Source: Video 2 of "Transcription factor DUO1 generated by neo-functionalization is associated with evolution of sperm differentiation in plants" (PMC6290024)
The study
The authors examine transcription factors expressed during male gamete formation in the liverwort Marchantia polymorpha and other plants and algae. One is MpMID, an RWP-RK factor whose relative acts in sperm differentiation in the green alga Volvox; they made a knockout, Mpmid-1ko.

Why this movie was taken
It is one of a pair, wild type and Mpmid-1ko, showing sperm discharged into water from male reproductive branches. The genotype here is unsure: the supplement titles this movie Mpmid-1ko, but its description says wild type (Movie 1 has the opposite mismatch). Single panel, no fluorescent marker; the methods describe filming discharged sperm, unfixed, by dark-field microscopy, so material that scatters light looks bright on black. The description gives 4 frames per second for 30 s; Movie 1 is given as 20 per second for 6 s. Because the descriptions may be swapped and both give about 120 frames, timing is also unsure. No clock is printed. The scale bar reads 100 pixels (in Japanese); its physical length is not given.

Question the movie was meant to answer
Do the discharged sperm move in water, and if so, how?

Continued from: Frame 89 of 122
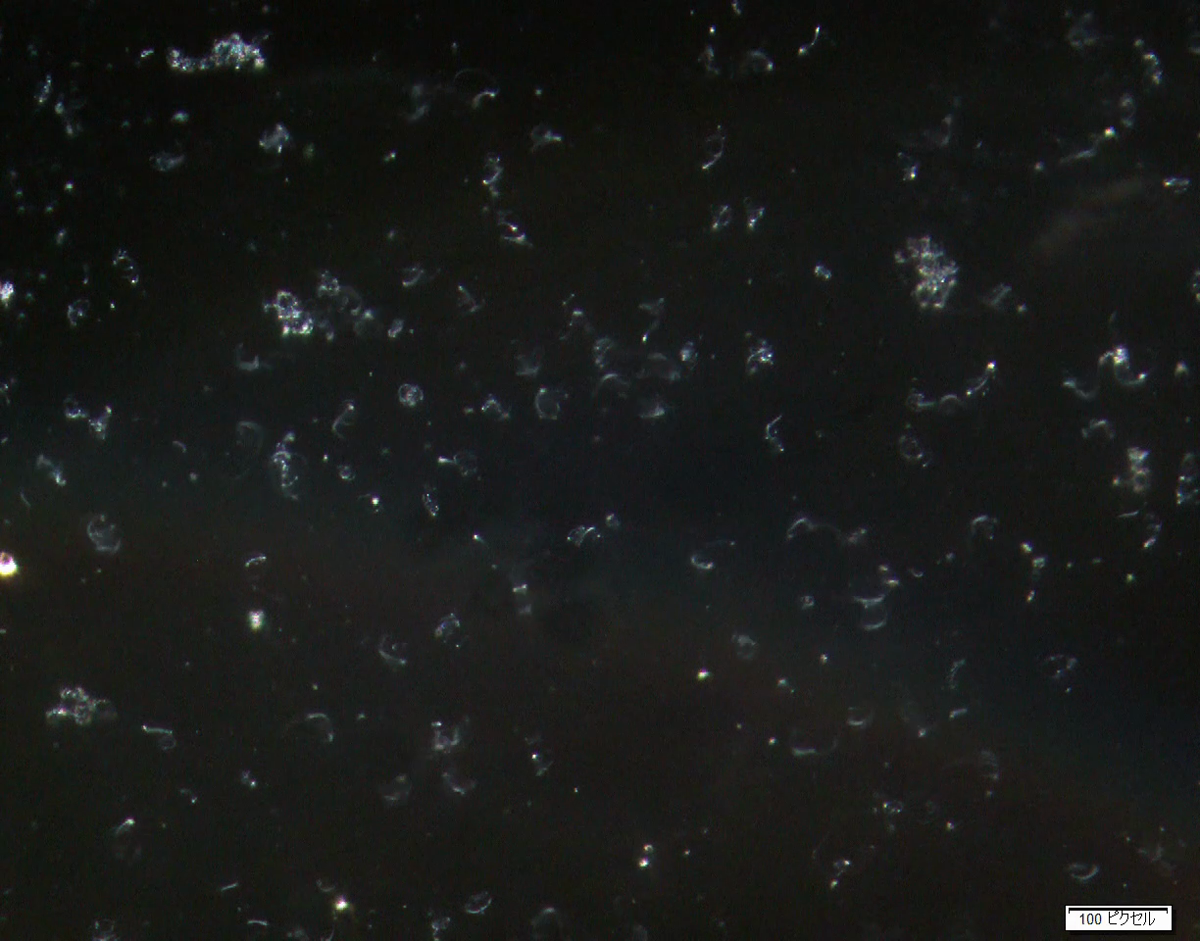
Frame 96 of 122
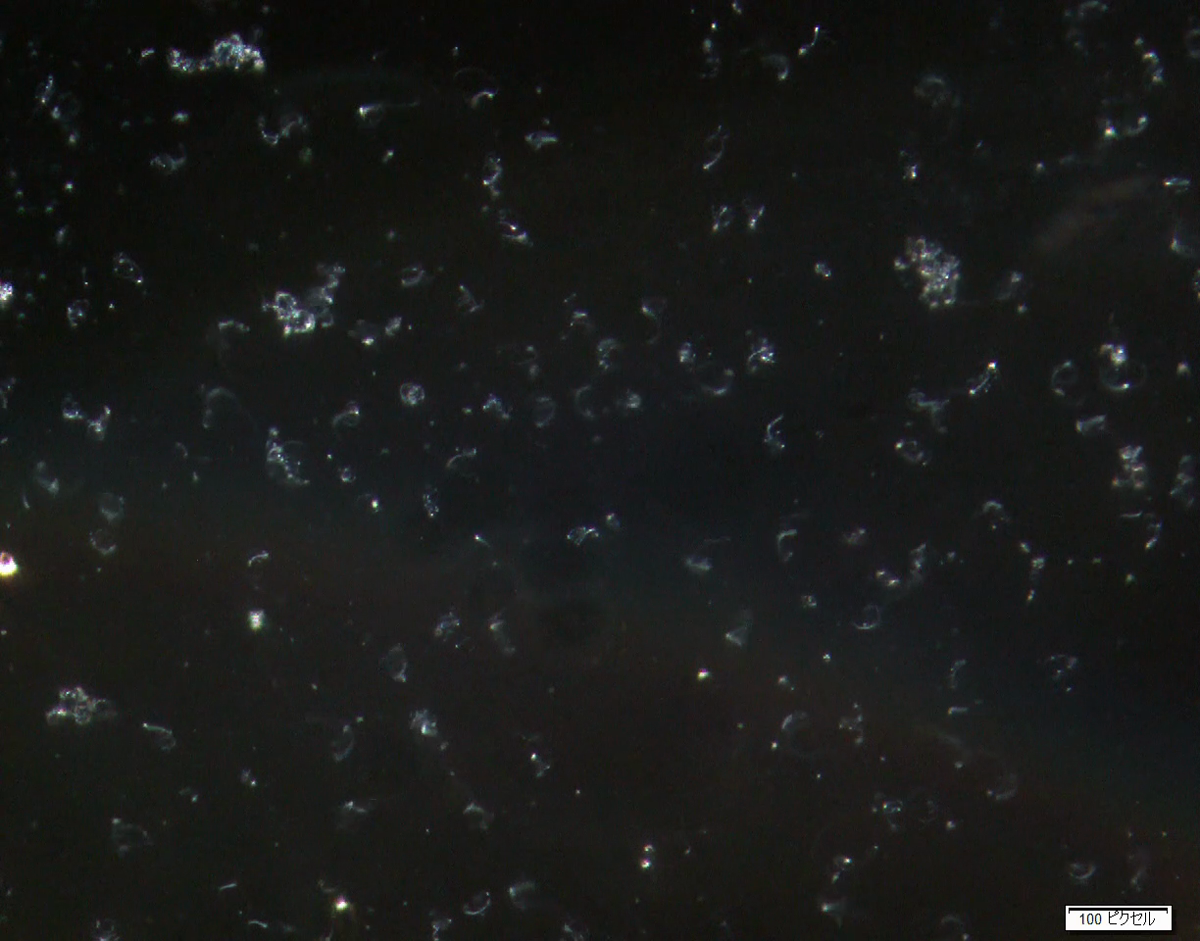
The free sperm keep swimming and steering, and groups that looked continuous resolve into separate cells. Left of the left-central clump, one crescent moves outward and then bends upward, about one body length on each leg; asymmetric flagellar beating or drag near the glass could turn it this way. Above that clump, another sperm advances more than a body length with a thin thread behind it, again probably a trailing flagellum.

The two crescents that parted beneath the granular cell draw further away on opposite sides, so neither stuck. The granular cell goes on swinging clockwise round the small body beside it, shifting by nearly a body length, as a loosely tethered, beating sperm would. The sperm descending below the central group keeps its pace as it passes a stationary granular cell, so nearness alone does not slow it.

The overlapping central crescents spread into distinct coils, which further favours crossing cells over swept flagella, and the short chain on the right opens a gap. The ring-shaped sperm remains still, so motility is still mixed.

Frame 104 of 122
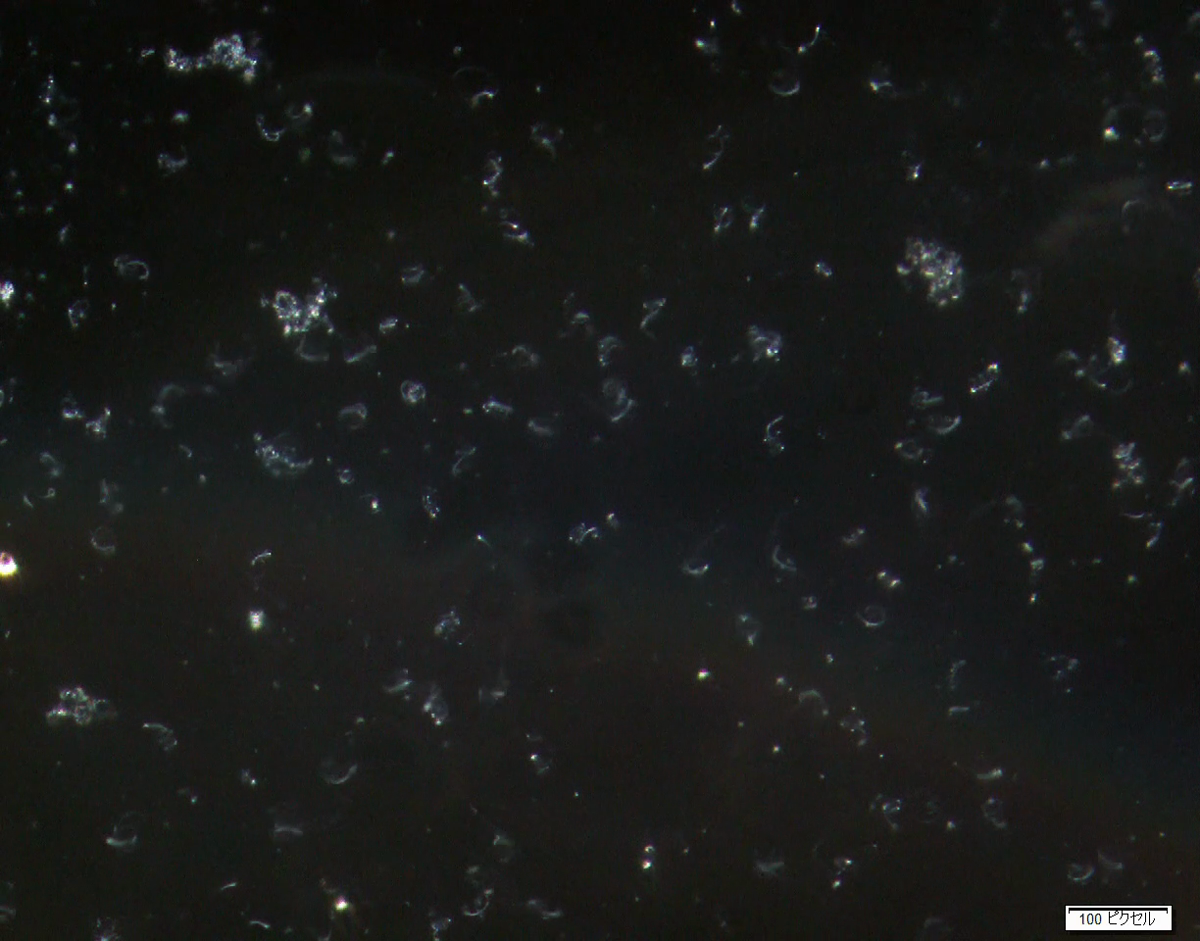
The free sperm still travel under their own flagellar thrust, with no visible loss of pace, and one begins to circle. Left of the left-central clump, the sperm that had turned upward swings over the top and down again, about two-thirds of a clockwise loop. Its neighbour below, the crescent that had climbed past the elongated granular cell, instead heads away to the side by nearly two body lengths in small, even steps as a broad arc. Two cells this close on such different paths must be steering themselves.

Lower down, a crescent descends about two body lengths and ends with a faint thread behind it, another likely trailing flagellum. Two sperm close by mainly turn and change outline, moving less than a body length.

The left-central clump loses its hazy upper extension, and a crescent later appears beneath it. One sperm may have crossed over the clump, though the path is hidden. Two of the coils that had separated in the central group overlap again, probably another crossing. The ring-shaped sperm remains still, so motility stays mixed.

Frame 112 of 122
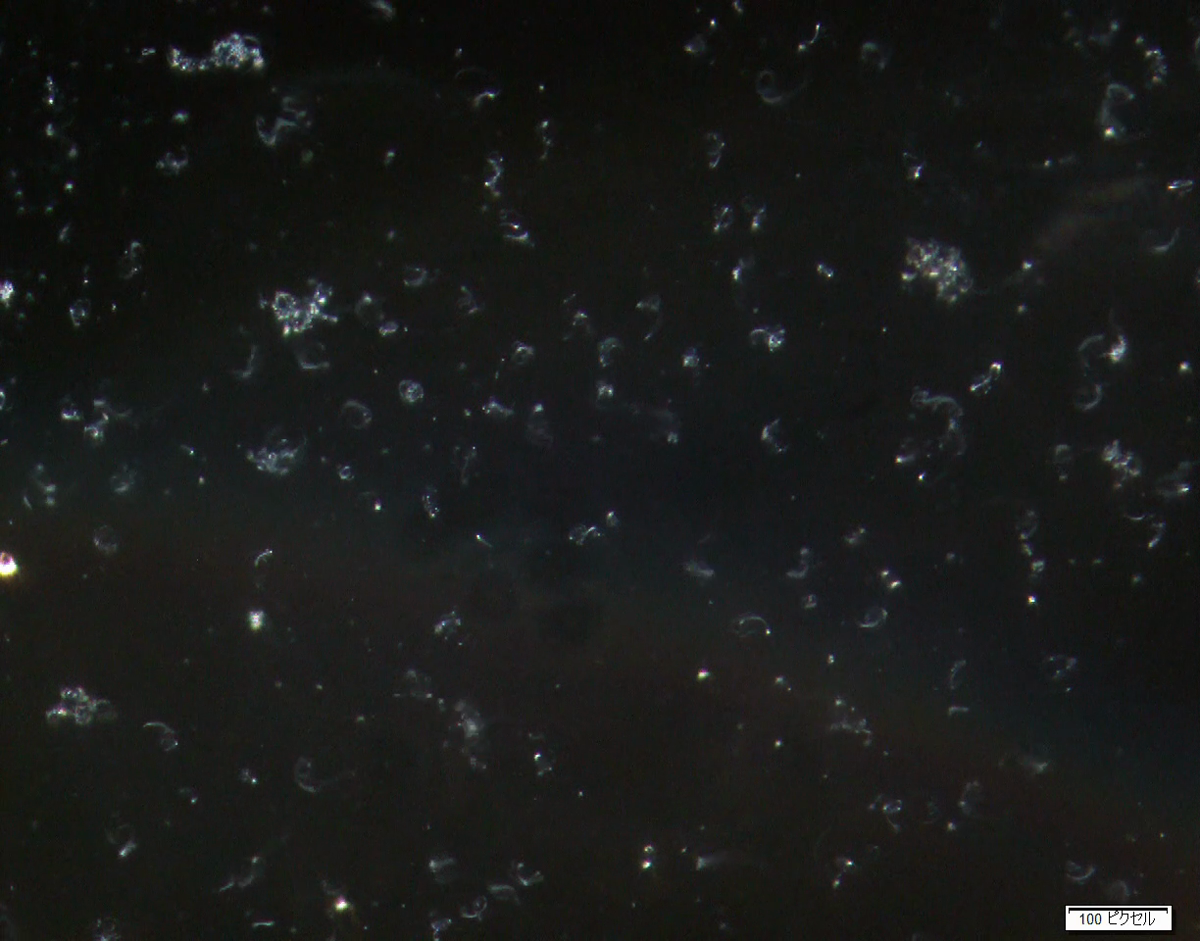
The free sperm keep swimming, and one shows that strong thrust need not give net progress. Left of the left-central clump, the looping crescent rises, swings over and descends again clockwise, about three-quarters of a lap and roughly three body lengths of path, yet it ends within about a body length of where it began. Such a tight loop suits asymmetric flagellar beating or drag near the glass, and a passive current would hardly turn one cell back on itself.

A sperm further out moves steadily about two body lengths toward two stationary granular cells, narrowing from a broad arc to a bright tip. A faint thread up to about two coil diameters long appears behind it, another likely trailing flagellum. It has only just reached the pair, so sticking cannot be judged.

Beside the clump, a third sperm climbs nearly two body lengths past a cell that stays put. Below the central group, two sperm meet and remain overlapped as a hazy body, either entangled or crossing. The ring-shaped sperm is still motionless, so motility remains mixed.

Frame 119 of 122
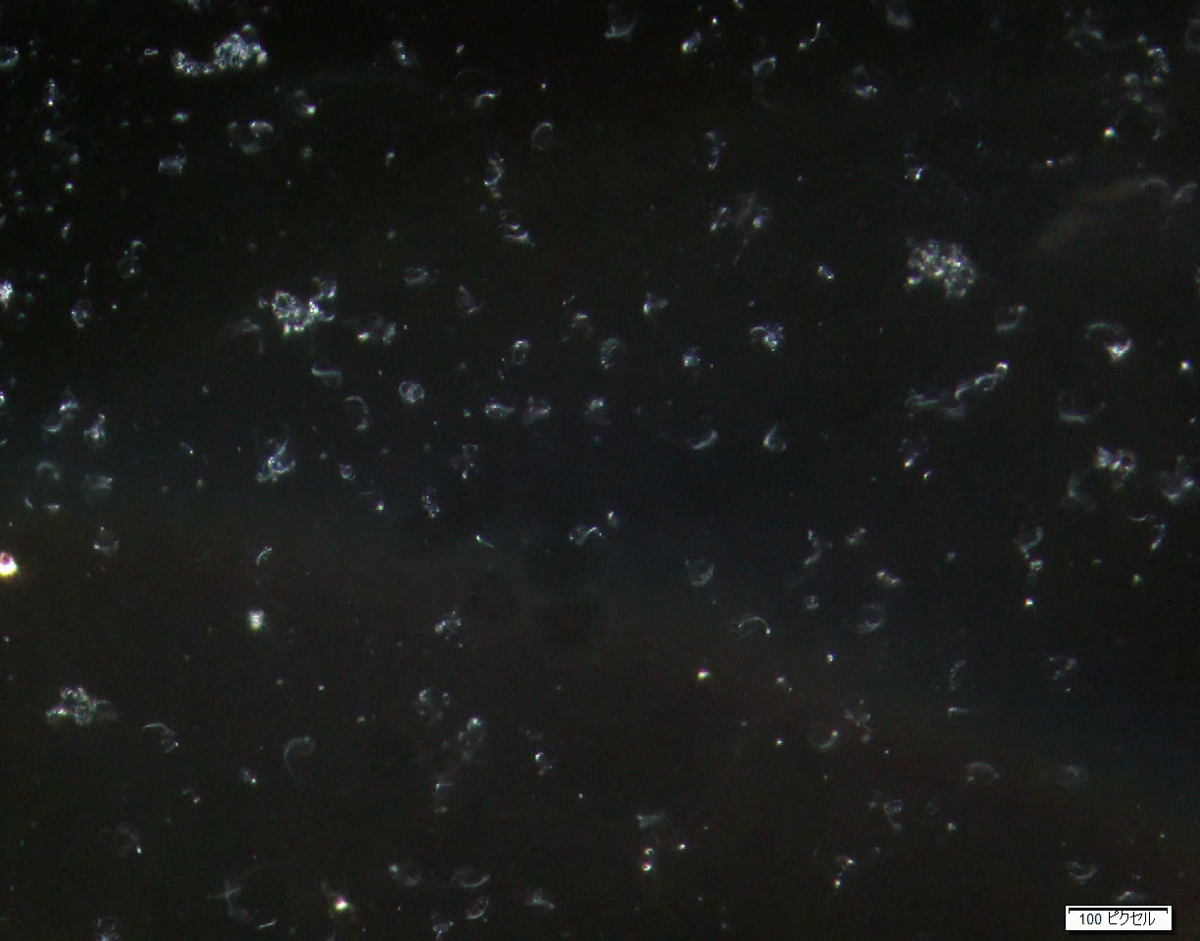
The free sperm are still swimming, and one keeps circling, so its steering bias is persistent. Left of the left-central clump, the same crescent moves outward, climbs, then turns back toward the clump in small, even steps. It has now made more than two clockwise laps at about eleven frames each, nearly 3 s at 4 frames per second, as expected from a steady flagellar asymmetry or drag along the glass.

Contacts again come apart. The overlapped pair below the central group separates by over a body length, with a faint streak between them, so crossing or brief entanglement is likelier than adhesion. Above the left-central clump, another overlapping pair splits. The sperm that had reached the two granular cells probably slides past the nearer one and ends beside the other, so it did not stick firmly at first contact.

The crescent beneath the clump mostly turns edge-on into a bar. The ring-shaped sperm remains still. The discharged sperm can clearly swim in water, but not all do so, and the genotype stays unresolved.

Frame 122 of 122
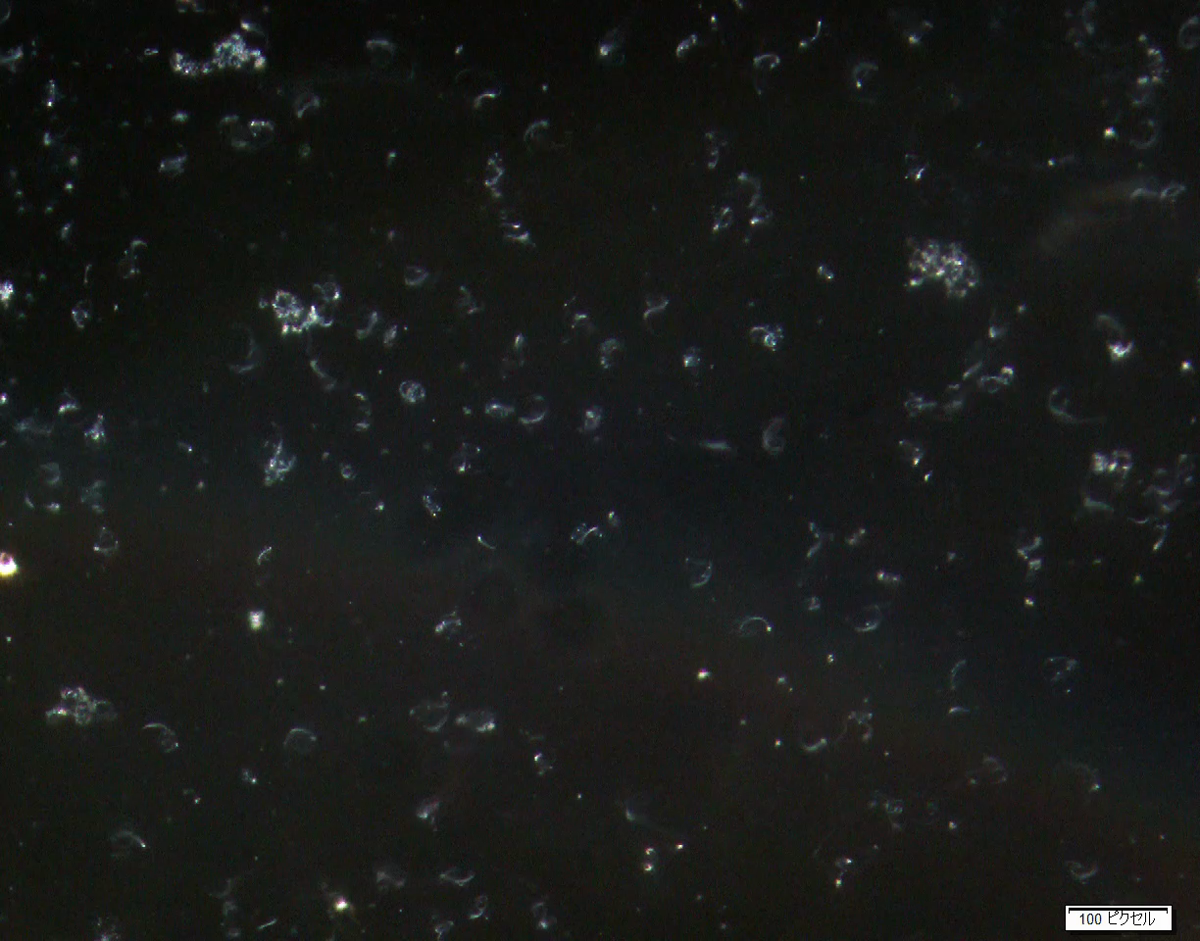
The free sperm are still swimming at the last frame, so flagellar thrust lasts through the recording. Below the central group, the pair that had overlapped draws further apart as the lower cell moves on about a body length. The streak between them fades, which favours crossing over a lasting link. Left of the left-central clump, the circling crescent descends about a body length, continuing its clockwise turn. On the right, the short chain loosens as one crescent separates from its neighbour, and a nearby sperm opens into an arc with a faint thread, probably a flagellum.

The upper-right clump, carried round counter-clockwise the whole time, now lies about half a turn from its starting orientation. The ring-shaped sperm never travels. The answer is therefore that many discharged sperm swim independently, roll and steer, some circle or pivot about one spot, and others stay still. If these are Mpmid-1ko cells, MpMID is not essential for motility; if wild type, this is the baseline. The movie alone cannot decide which.

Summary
*Marchantia* sperm are slender coiled cells with two flagella at the front (PMC9947651), known from other work to be bent by dynein. Frames 1–122 span about 30 s at 4 frames per second or 6 s at 20; 4 is likelier (see below). At frame 1 the discharged sperm lay scattered in water with some clumps. By frame 5 (1 or 0.2 s) individual cells were turning and shifting beside stationary neighbours. By frames 12–25 (up to 6 or 1.2 s) a subset swam steadily, at about one coil diameter per second or five, alternating between ring, crescent and bar, probably as the coil rolled. One could be followed for about eight coil diameters between frames 37 and 79. Swimmers kept independent headings, met other cells and usually parted again, and faint trailing threads, probably flagella, appeared behind several. From start to end other active sperm went nowhere: some circled in open water, one swung around a granule as if tethered, and several clumps turned bodily. Swimming lasted to the end, while cells such as the ring-shaped sperm never travelled.

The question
The discharged sperm do move in water: many swim actively, rolling and steering separately, while others circle, pivot or stay put. The movie answers this clearly at the qualitative level. Frames 5–12 establish motility and progress, frames 25–30 and 75–82 show neighbours moving in opposite directions, which argues against flow, and frames 93–122 show a cell making more than two laps of a tight circle. How they move is answered partly: the flagellar beat is not resolved, and absolute speed is uncertain because the scale is missing.

The paired Movie 1 helps with the clock. Its sperm advance only about 0.6 coil diameter in seven frames, against 1.2–1.5 for clear swimmers here, and its specks jitter far less between frames, as expected if Movie 1 was filmed faster. With the rates as described, the two sets swim within about twofold of each other; swapped, they would differ more than tenfold. This favours 4 frames per second here with moderate confidence, assuming equal magnification and similar sperm.

The effect of MpMID is not answered. If these are Mpmid-1ko cells, MpMID is not essential for motility; if wild type, this is only the baseline.

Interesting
1. Motile and non-travelling sperm share the same water. About half of the sperm-sized and larger objects here shift or change within 30 frames, against about 80% in Movie 1, where nearly all cells are active. Objects here include debris and clumps, and the still sperm may be immature, damaged or stuck, so this difference cannot be assigned to genotype. I am confident of the difference, not of its cause. Viability staining, flagellar immunostaining and non-stick chambers would separate these.

2. Several sperm circle, some clockwise and some counter-clockwise. One right of the lower-left clump makes about three clockwise laps over the whole movie, and one left of the left-central clump laps every eleven frames or so near the end, while another in the central group turns counter-clockwise (frames 47–75). In mouse, sperm that do not roll circle one way or the other depending on which face they keep toward the viewer, and tethered ones spin (PMC4354980). Here too a flagellar asymmetry, or drag at the upper or lower glass, could set the sense. I am confident of the circling, less so of its cause. High-speed tracking in deep and shallow chambers, with an attractant gradient added, would show whether the bias is intrinsic and adjustable.

3. Three clumps turn counter-clockwise as bodies: the upper-right one by about 175 degrees, another on the right by a similar amount, and the elongated one below the left-central clump by well over one turn. The lower-left clump does not turn at all. Trapped beating sperm pushing off-centre are the likeliest motor, since a current would also move nearby specks. My confidence in the rotation is high, in the cause moderate. Blocking dynein, or killing the sperm, should stop it.

